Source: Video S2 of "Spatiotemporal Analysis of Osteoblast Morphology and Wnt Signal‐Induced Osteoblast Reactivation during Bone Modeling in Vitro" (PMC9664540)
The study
The authors culture primary calvarial osteoblasts from newborn CAG-EGFP mice under differentiation conditions, in which they form bone nodules, and use live two-photon microscopy to follow cell shape, cell behaviour and collagen matrix production.

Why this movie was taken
It is a short, fast three-dimensional time-lapse of a group of osteoblasts, made to examine their cell surface. Green is EGFP, carried by the cells. The second colour (pink to red, yellowish where it overlaps green) appears to be the signal extracted by frame-by-frame differences, marking places that changed between time points. One rendered 3D volume in a gridded box. Stacks cover about 30 µm in depth in 1 µm steps (resonant scanning). The printed clock runs from 0 to about 74 s; the bar labelled Time is a colour scale. No scale bar is readable; the culture day and whether the cells received any treatment are not stated for this movie.

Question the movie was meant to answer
Does the surface of these cells change over about a minute, and if so, where on the cells in three dimensions?

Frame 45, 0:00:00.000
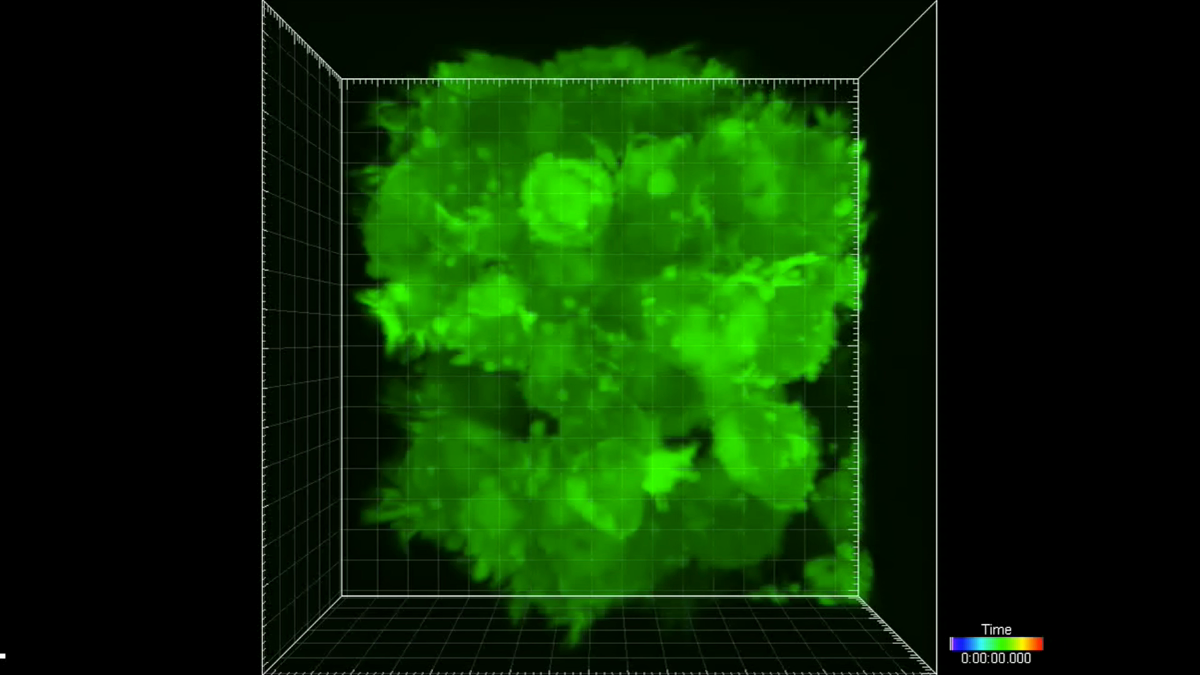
These osteoblasts are packed into a nearly continuous group, and their surfaces are far from smooth: short, finger-like projections fringe the outer cells, folded ridges run along some upper surfaces, and small rounded knobs sit on others. Osteoblasts build bone by secreting collagen-rich matrix that later mineralizes, and in culture they gather into nodules where they do this together. Beneath the membrane lies an actin cortex. In cells generally, actin polymerization pushes out filopodia and ruffles, myosin pulls on the cortex, and pressure can inflate blebs where the cortex is weak or detached. Such structures turn over within seconds to minutes, so a roughly one-minute series can tell whether these projections are active or static, and whether activity favours free surfaces, cell borders or the matrix side.

EGFP fills the cells, so it shows their shape and thickness, not actin or collagen. The group is mixed: broad, dim, probably flatter cells lie among compact bright ones, including a rounded cell with a ruffled rim and a small spiky body beside a gap. That rounded cell might be thick, detaching or preparing to divide; one frame cannot say. No change signal is evident yet, so the projections record form, and motion remains to be tested.

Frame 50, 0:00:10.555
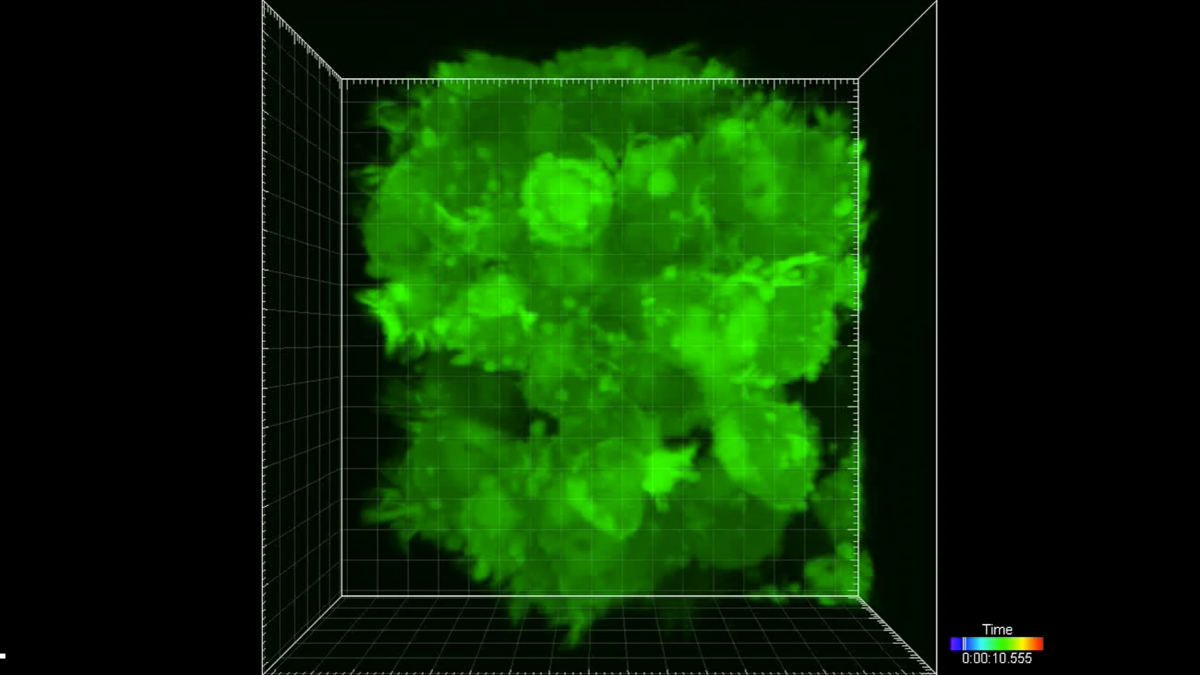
The osteoblasts are seen here at a single moment rather than through ten seconds of stillness. Cell borders, gaps, the folded ridge, the fringe of projections, the knobs, the spikes of the small body and even the finest surface texture stay exactly as they were. Living membranes would hardly freeze that completely, so one volume is probably held on display while the clock runs on.

How long these projections last therefore remains open. In other cells a bleb can inflate over roughly 10 to 30 seconds and then takes a minute or two to be drawn back (PMC4632591), while actin-driven fingers and ruffles can turn over in seconds; any of these could be under way in the cells without showing here. The rounded cell is unchanged too, but detachment or mitotic rounding takes many minutes, so its state also remains open. The change signal is still not shown.

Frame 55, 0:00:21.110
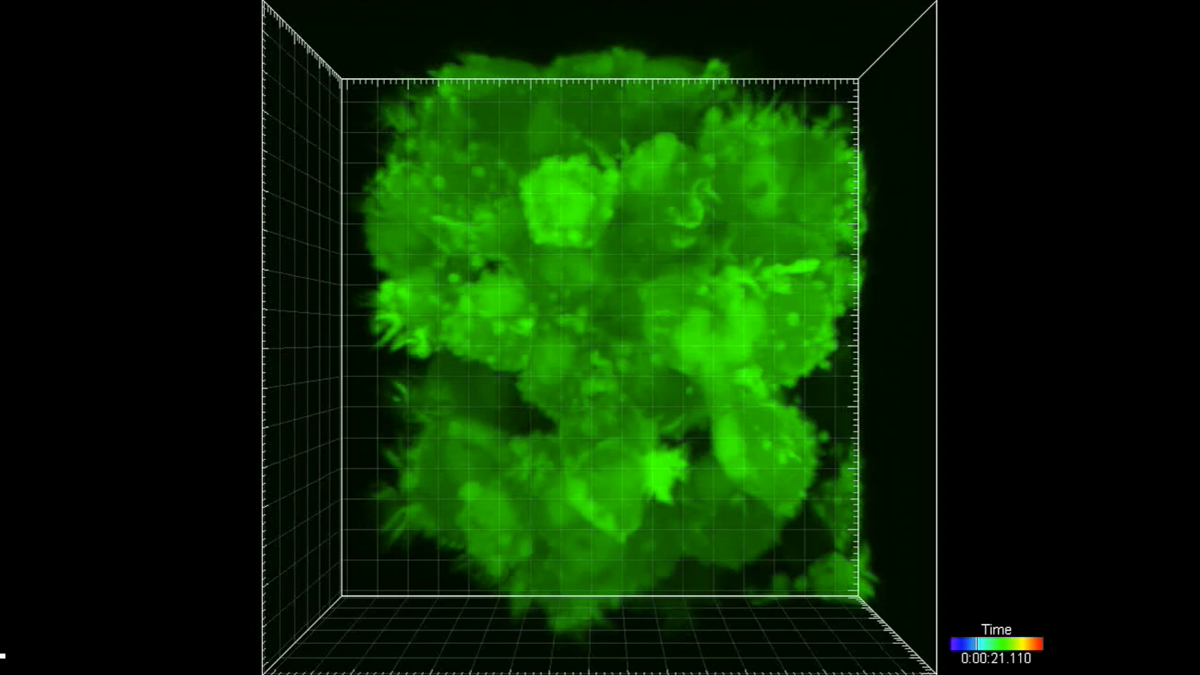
The osteoblasts have remodelled their surfaces while the cell bodies kept their places. At the free outer edge, broad pointed projections have given way to separate, curved fingers. The small spiky body beside the gap has lost its longest spikes, and a rounded knob near the rounded cell is gone. A curved ridge now stands out on the neighbouring upper surface, and the rounded cell's rim has become angular. Both edges and upper surfaces are therefore active. Local actin assembly and disassembly probably reshape the fingers and ridges, and the lost knob could be a retracted bleb, though EGFP cannot show either.

All of this appears in one step, between about 10.6 and 13.2 seconds, and nothing moves afterwards. Independent protrusions would hardly switch together, so these are probably two volumes, each held on display, rather than a coordinated burst. The cells' surfaces are thus sampled as snapshots, and how fast any one projection grew or withdrew between them cannot be read. The change signal remains absent.

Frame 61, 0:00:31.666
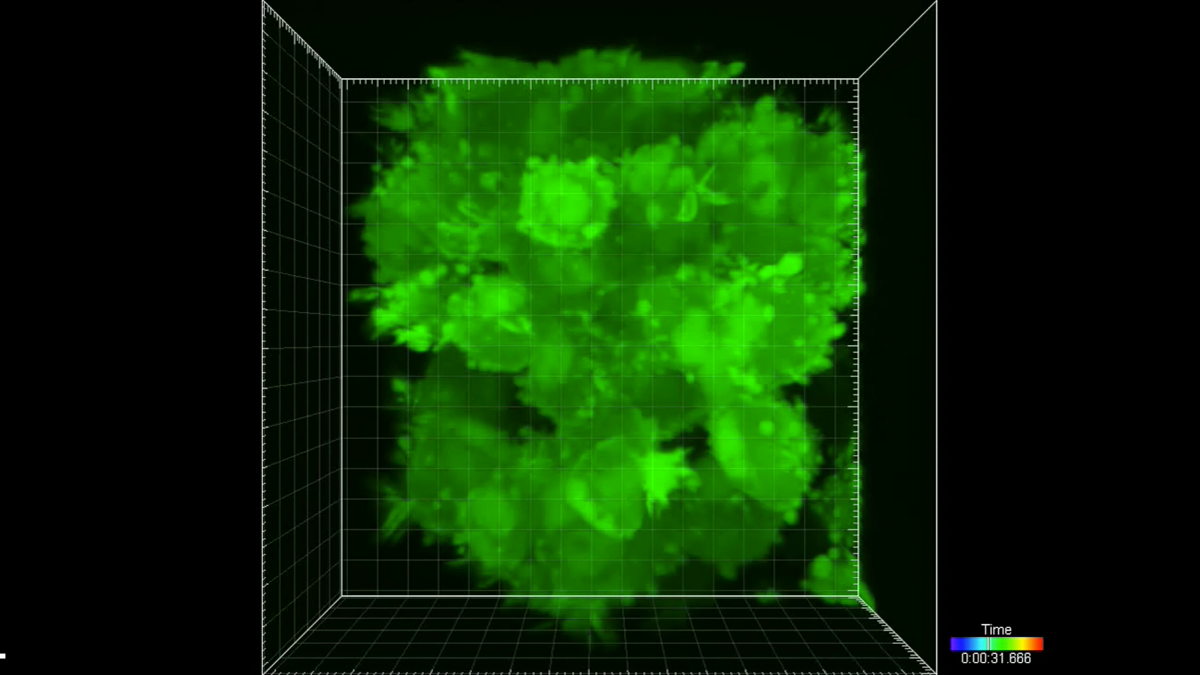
The osteoblasts have reshaped their surfaces again while their cell bodies and the gaps between them stayed put, so the activity lies in the surface rather than in migration. At the outer edge, the curved fingers have become broader, pointed projections, one reaching further out, and the small body beside the gap has long spikes again. The S-shaped ridge is now a looped fold with straight spurs, the rounded cell's rim is scalloped, and rounded knobs sit on several surfaces. Local actin turnover probably drives the folds and spikes; the knobs could be blebs.

Again this appears in one step, between 21.1 and 23.7 seconds, then holds. Two steps about 10.6 seconds apart strengthen the held-volume reading, so speeds cannot be read between them. The returning spikes, pointed edge and ruffled rim recall the opening state, but across the group the surface differs from that first volume as much as from the second. This is therefore renewed protrusion by the cells at favoured sites, not an earlier volume replayed. The change signal remains absent.

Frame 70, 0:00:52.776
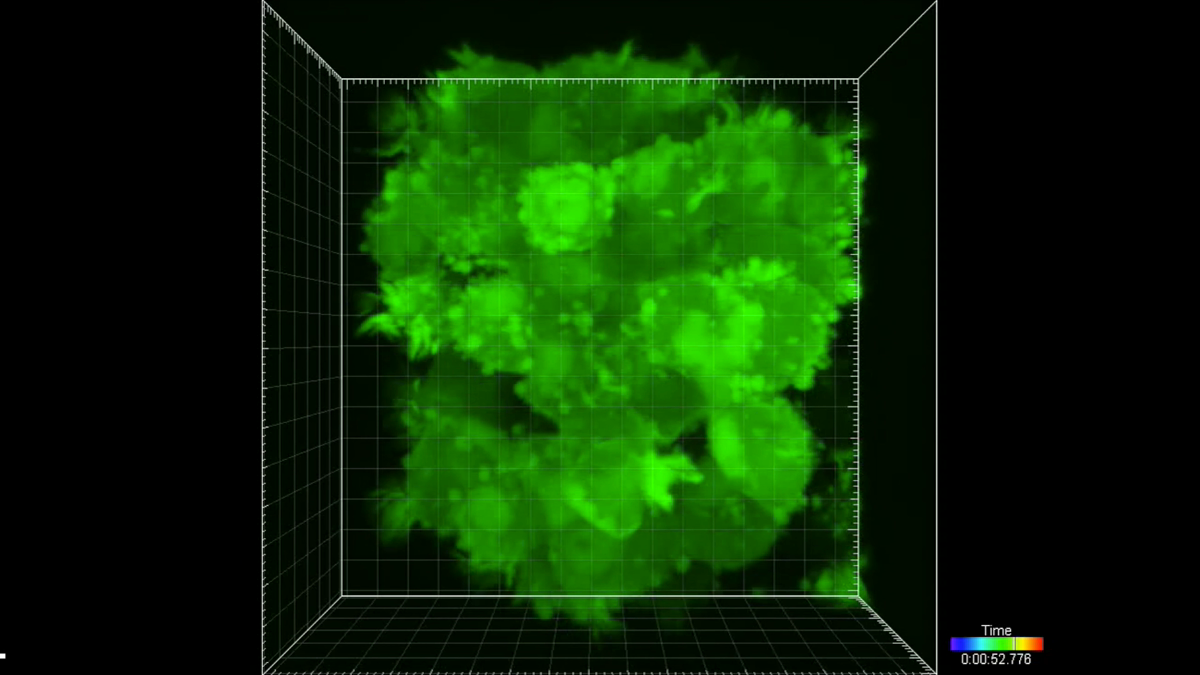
The osteoblasts keep rebuilding folds and projections on cell bodies that stay put. On the upper surface, the looped fold narrows to a bent ridge while its straight spurs turn into a fan of fine fingers; by the next volume the fan is mostly gone and a short oblique ridge with a tufted end remains. The rounded cell's scalloped rim draws into points, then becomes a ring of small knobs, while its body keeps its size and place. On the large bright cell, the ridge ending in a bulb becomes a row of short, blunt processes, and the small body's spikes give way to a fan, then thick branches. A large knob on the cell across the gap disappears. Local actin turnover probably drives the folds and points, while some knobs may be blebs.

The switches fall between 31.7 and 34.3 seconds and between 42.2 and 44.9, so the roughly 10.6-second held-volume pattern continues. Each volume shows new shapes, which is real remodelling seen in snapshots. The change signal remains absent.

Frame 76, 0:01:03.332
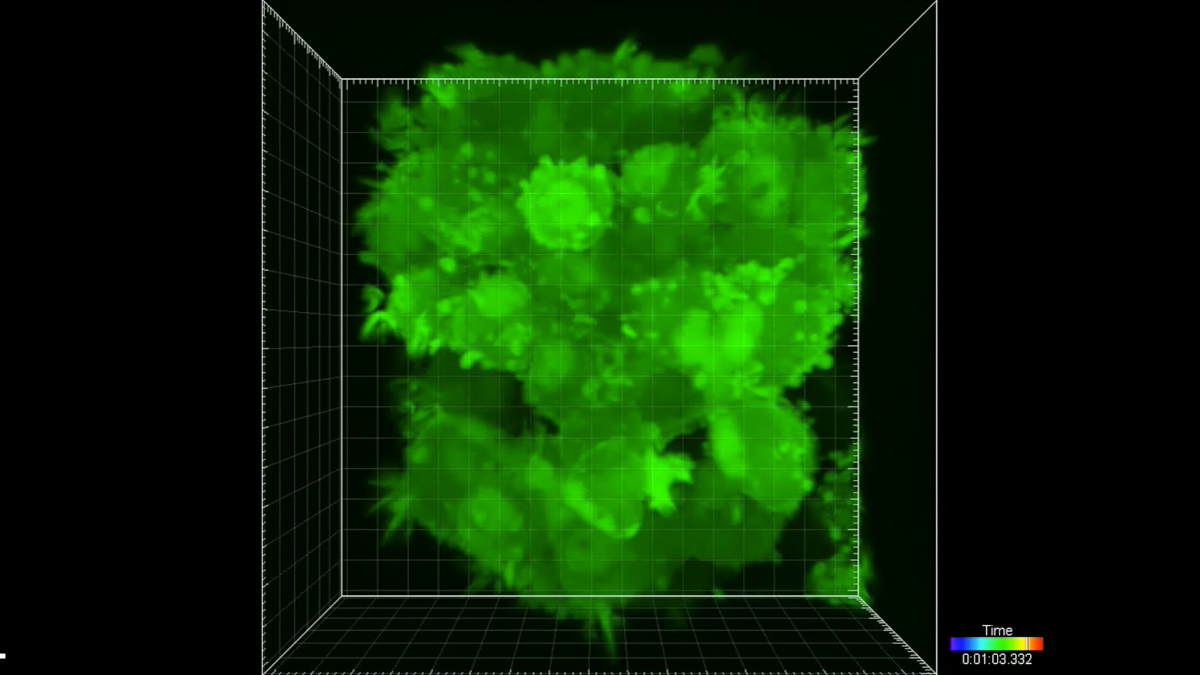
The osteoblasts are still rebuilding their surfaces without moving their bodies, and sites that had flattened are growing out again. The short oblique ridge on the upper surface is now larger and branched, with a small knob and a crescent-shaped fold nearby, which looks like repeated folding at one active patch. The rounded cell's ring of knobs has become a crown of distinct blunt projections, most evident on one side, while its body keeps its size.

Free edges change too: a long spike extends from the outer margin, curved fingers loop out elsewhere, and the small body's branches are shorter and stubbier. The thin, dim cell near it changes from a rounded to an angular margin. Actin growth and disassembly, with myosin tension, probably produce this mixture of extension and retraction.

The switch falls between 52.8 and 55.4 seconds, then holds, fitting the roughly 10.6-second volume interval. The change signal remains absent.

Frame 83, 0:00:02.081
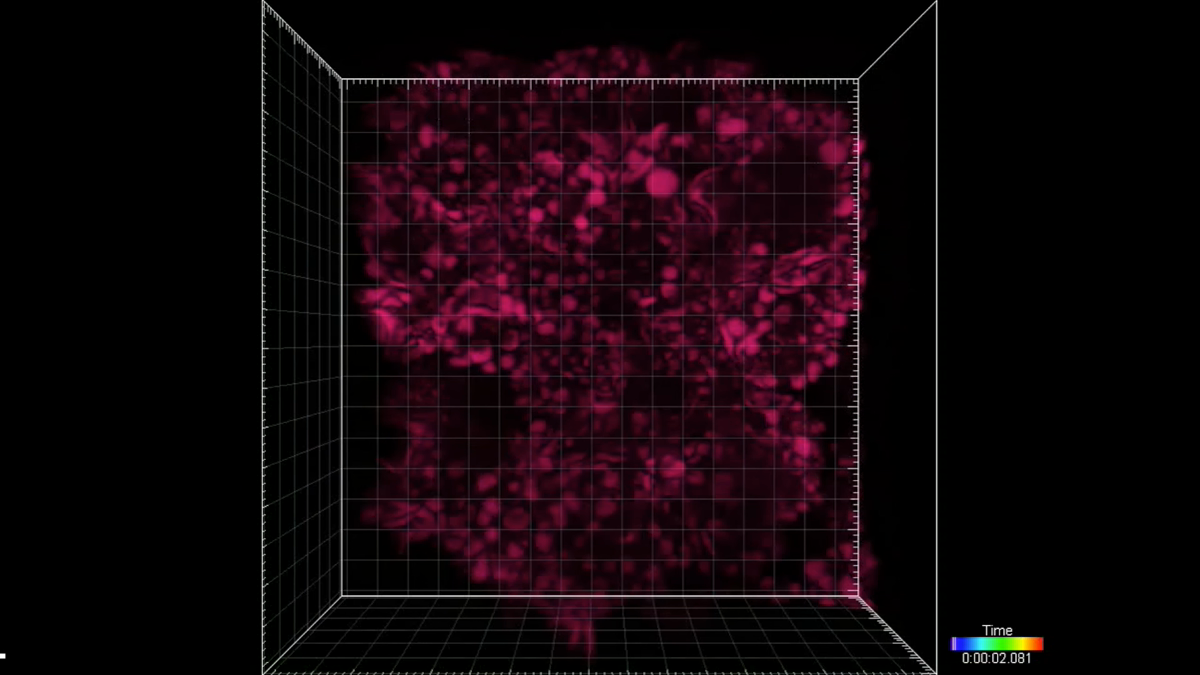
The osteoblasts rework their surfaces once more, and the change signal, now shown alone, places this activity across the whole group. Between about 63.3 and 66 seconds, the rounded cell gains a large knob on its rim, the branched ridge becomes a bent fold with fewer arms, nearby knobs and the crescent fade, and the small body regrows thin spikes. After 73.9 seconds the clock runs backward, so the returning shapes are playback, not reversal by the cells.

At 2.1 seconds of the restarted clock, change appears as many rounded spots, curved folds and streaks at margins and across cell faces, while several cell-body interiors stay dark. That supports active surfaces on stationary bodies. The largest spot coincides with the knob that stood beside the rounded cell in the first volume, whereas sites that gained cytoplasm only in the second volume carry no extra signal. This pattern therefore probably compares the first volume with an earlier one not shown, and the spot marks the knob swelling. Round spots would fit blebs, and arcs would fit actin-driven folds. The signal alone cannot separate growth from retraction, and this single view does not settle depth.

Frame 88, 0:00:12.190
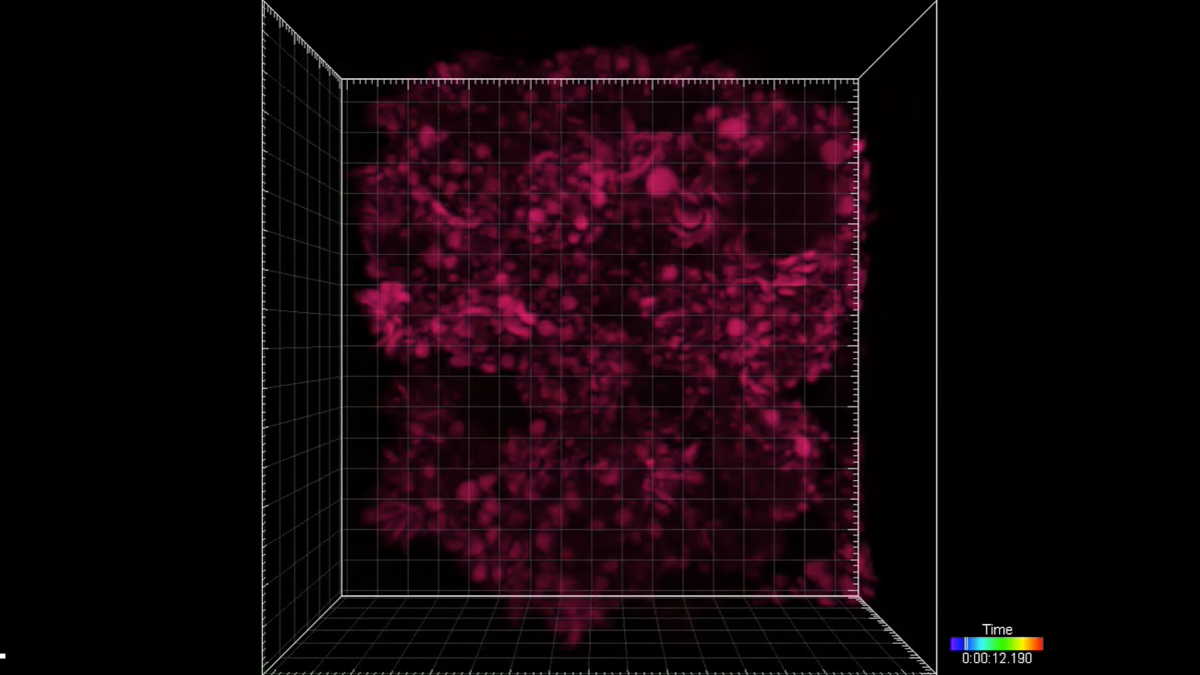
The osteoblasts shift their surface activity to partly new sites, while other sites change again in the same place. The change signal holds one pattern to about 9.7 seconds and is replaced by 12.2 seconds. Beside the largest round spot, a long arc gives way to nested crescents, probably a fold that moved or re-formed. A cluster of spots and streaks on another cell shrinks to one main spot, and elsewhere radiating, finger-like streaks appear.

This pattern matches the difference between the first two EGFP volumes, with growth and loss both marked. The largest spot persists because the knob there, present in the first volume, has gone from the second: its earlier mark was probably the swelling and this one is the loss. Several smaller spots repeat in the same way. A knob caught in only one volume lasted less than about 21 seconds, short for a bleb in other cells, where drawing one back alone can take a minute or two (PMC4632591), so a bleb is likely but not proven.

Several broad cell faces stay dark, so the bodies remain stationary beneath active surfaces.

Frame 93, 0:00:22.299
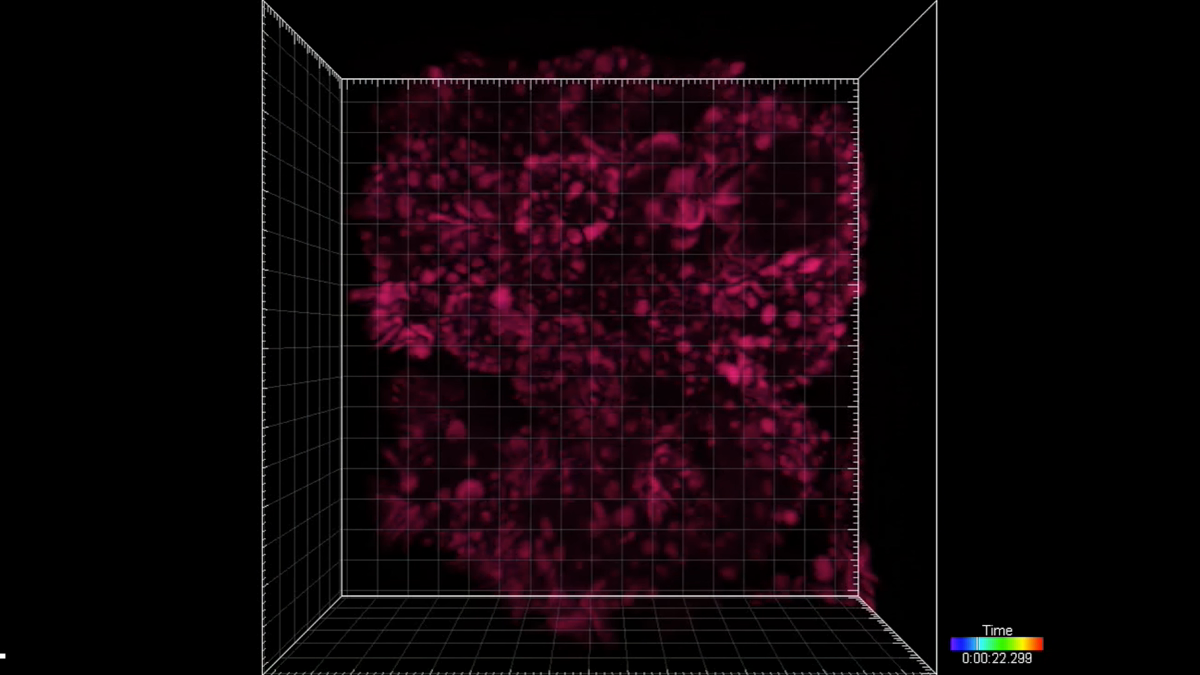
The rounded osteoblast now shows its surface activity mainly around its rim, while its centre is largely quiet. The change signal holds until 19.8 seconds, then by 22.3 seconds outlines this cell as a ring of small separate spots, with only a few inside. Many small protrusions are therefore growing, shrinking or shifting around it, matching the scalloped rim seen earlier. Part of the ring could come from side walls stacking up in this view.

The largest spot has gone after two patterns, and a broad patch with radiating streaks lies beside its former place. That fits one short-lived bleb marked once as it swelled and once as it retracted, with nothing regrown there. Elsewhere, the outer margin changes as a comb of parallel, finger-like streaks, probably actin-supported projections, and another cell gains a spray of them. One smaller round spot still persists, so some sites stay active longer. The dark faces remain in place.

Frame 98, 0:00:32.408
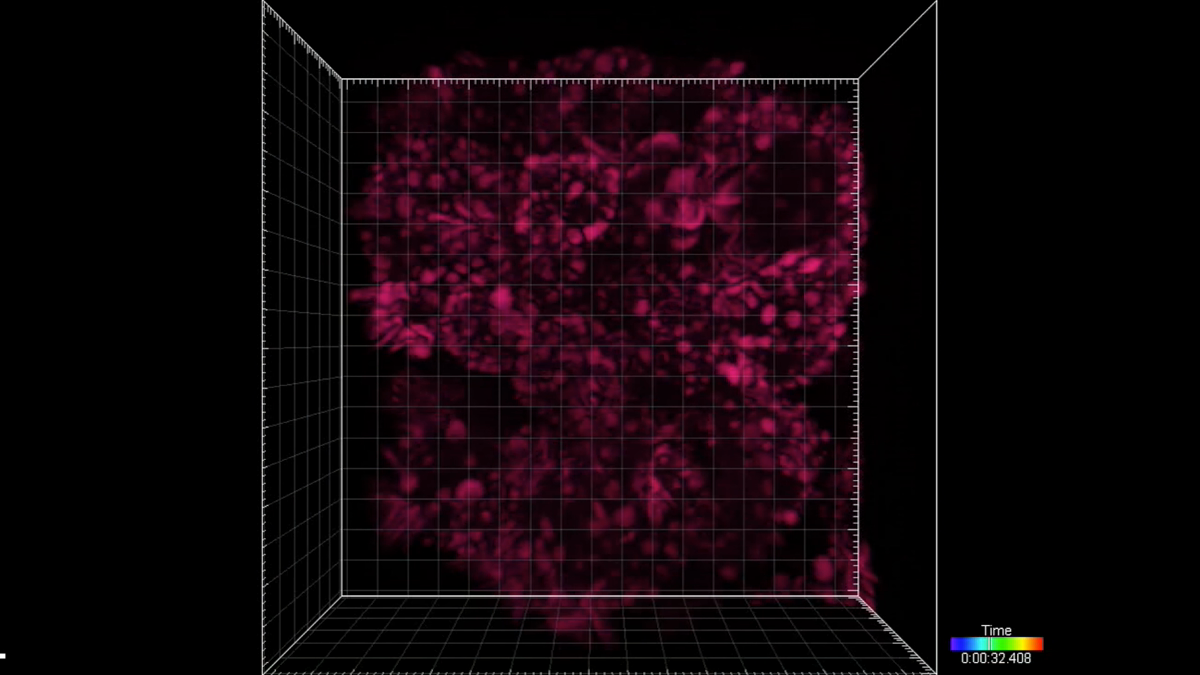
The osteoblasts show no new surface activity over these ten seconds: the ring of spots on the rounded cell, the comb of streaks at the outer margin and the round spots on other cells all keep their shape and place. This is one comparison between volumes held on display, so it does not mean the membranes paused. Protrusions that rose and fell entirely between two volumes would leave no trace.

The held pattern does help with the rounded cell. A sideways shift of its body would probably mark opposite edges as crescents, and swelling or shrinkage would give a more continuous band. Its separate spots, spread around the rim, better fit many small protrusions changing individually, probably through local actin turnover or blebbing. Whether each spot is growth or retraction, and at what depth it sits, remains open.

